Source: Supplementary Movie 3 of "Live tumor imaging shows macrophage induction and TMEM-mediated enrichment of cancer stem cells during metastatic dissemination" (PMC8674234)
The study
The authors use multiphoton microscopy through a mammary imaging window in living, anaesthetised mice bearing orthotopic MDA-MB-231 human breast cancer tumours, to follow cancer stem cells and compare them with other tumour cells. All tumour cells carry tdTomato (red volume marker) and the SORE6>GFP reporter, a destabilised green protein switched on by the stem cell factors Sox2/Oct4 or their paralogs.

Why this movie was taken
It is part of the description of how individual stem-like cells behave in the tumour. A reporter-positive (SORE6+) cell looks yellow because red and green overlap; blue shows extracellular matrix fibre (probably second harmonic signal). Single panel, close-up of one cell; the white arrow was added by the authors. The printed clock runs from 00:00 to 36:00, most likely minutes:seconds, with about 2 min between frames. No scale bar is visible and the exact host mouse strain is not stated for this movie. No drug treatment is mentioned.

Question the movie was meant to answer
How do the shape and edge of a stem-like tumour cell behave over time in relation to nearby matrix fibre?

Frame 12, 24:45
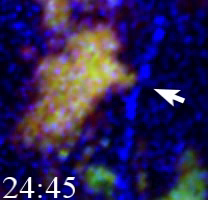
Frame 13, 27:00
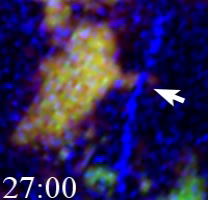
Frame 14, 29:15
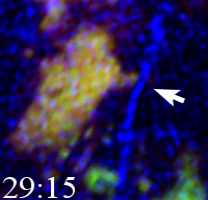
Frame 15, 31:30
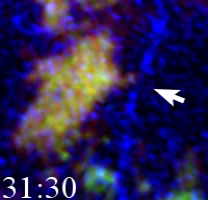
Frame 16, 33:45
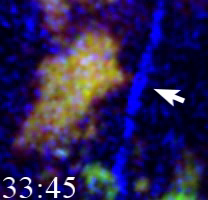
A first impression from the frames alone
Brief tumour-cell tip beyond the fibre, then steady emptying of the process. Seen: the process broadens and fills at 24:45. At 27:00 a tdTomato-bearing tip lies in line with it on the far side of the fibre. By 29:15 only a trace remains, and the process empties to a nub by 33:45, with no lasting hole in the strand. Inference: the cell may thread a very thin neck past the fibre without cutting it, or shed a small fragment there. Withdrawal straight after the crossing suggests a failed or completed probe. A tip drifting through the optical slice could look the same, and no neck is resolved.

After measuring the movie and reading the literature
Tumour cell tip briefly appears beyond collagen fibre
In one cell, a small spot of tumour-cell colour sits just beyond a collagen fibre for one frame and faintly in the next, in line with the cell's protrusion; the signal is real, but one optical plane cannot show whether it belongs to that protrusion.

This is one event in one cell, seen in 2 of 17 distinct frames, and the decisive test, neighbouring z-planes, is not available. A stem-like breast tumour cell faces a single collagen strand and pushes a short process against it. The first reader saw a spot of tumour-cell colour beyond the strand at 27:00, followed by emptying of the process.

The spot is real. Red beyond the strand averages 50 at 27:00 and 17 at 29:15, against 0.3-7 in all other frames. At 27:00 it exceeds all 1,926 background boxes; the 29:15 trace only equals the brightest of them. Green is present at 27:00 but not at 29:15. The spot lies in line with the process, about 2 um past the strand centre (scale bar of Fig. 2c). Between them red drops to background, and the gap sits on the far flank of the strand. Bright blue does not suppress red elsewhere. A weak tail runs from the spot down the far flank.

The emptying is only partly distinctive. Process signal halves from 27:00 to 33:45, more than bleaching explains, then levels off with a nub left at 36:00. It had fallen by a similar amount from 04:30 to 22:30 and refilled, as expected of the oscillating protrusions the authors report. Some loss at 31:30 coincides with weaker fibre signal. The strand remains continuous.

The likeliest explanation, inferred and not shown, is one process passing over or under the fibre with its neck outside the plane. One other cell, in Movie 6, makes a thread that can look like a bead with a dim neck, and the z-step was 5 um. Several measurements go against it: the clean gap, the tail, the nearly green-free trace at 29:15, no relation between tip and process brightness, and no tip when the process was fullest. These favour the main rival, another thin structure entering the slice. Shedding is possible, but nothing is seen leaving. No opened movie offers a second fibre contact.

The authors chose this frame for Fig. 2c as an invadopodium interacting with matrix; in the passages read they do not mention the far-side tip. The nearest opened work reports protrusions next to and perpendicular to collagen in the same tumour type; invadopodia pushing fibres in vitro are also known. What is left as new is one unreplicated image of a tip beyond a strand. Crossing, threading without cutting, and failed or completed probing are untested.

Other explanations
(1) A different or out-of-plane thin structure entering the slice along the far side of the fibre: about 28%. For: tail along the far flank, background-level gap, frame 14 trace G/R 0.03 against 0.22 for equally dim cell edge, frame 13 tip G/R 0.34 against 0.47 for cell edge of similar brightness, focus change at frame 15. Against: no comparable far-flank object in the other frames; both colours at 27:00. Test needed: adjacent planes, not available. (2) Shed cytoplasmic fragment: about 8%. For: separate blob, process shrinks afterwards. Against: nearly gone next frame, no tracked departure. (3) Noise, compression or channel mask: about 3%. Against: frame 13 signal far above background in two channels and visible in Fig. 2c. A mask acting only at the fibre is not fully excluded. (4) Motion double image within the frame: about 4%. Against: no doubled cell edge or fibre in frame 13, by eye only.

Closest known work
Nearest: PMC4227649 (opened, passages): MDA-MB-231 tumours in vivo, slow cells with small invadopodium-like protrusions adjacent to, and commonly perpendicular to, collagen fibres and vessels. Same cell line and protrusion class; in the passages read no tip past a single fibre, and that single image is all that is left as new. PMC8674234 (source, passages): same cell and frame shown, tip not described. PMC6814785 (opened, passages): MDA-MB-231 invadopodia push and bend collagen fibres in vitro; here the fibre is at most passed. PMC8786978 (opened, passages): model of protrusion-retraction in a fibre network, not in vivo. Abstract or title only, not opened: PMC10605924 (long protrusions through basement membrane), PMC9498339 (basement-membrane micro-perforation), PMC4602187 (microvesicles versus invadopodia).

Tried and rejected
Noise for frame 13: rejected. SHG saturation or subtraction hiding red as a general rule: not supported. XY drift: the fibre beside the process shifts by less than 1 px between frames 12 and 15. Faint repeat probes in frames 7, 10 and 17 (box 6-7): too weak to claim. Link between tip and process brightness: tested, came out against. Island count in Movie 6: islands in 25 of 49 frames, but many lie on a neighbouring cell or an isolated background dot, so not used as a rate; in the main movie the same count finds the tip only merged with the drawn arrow, so box measures were used.

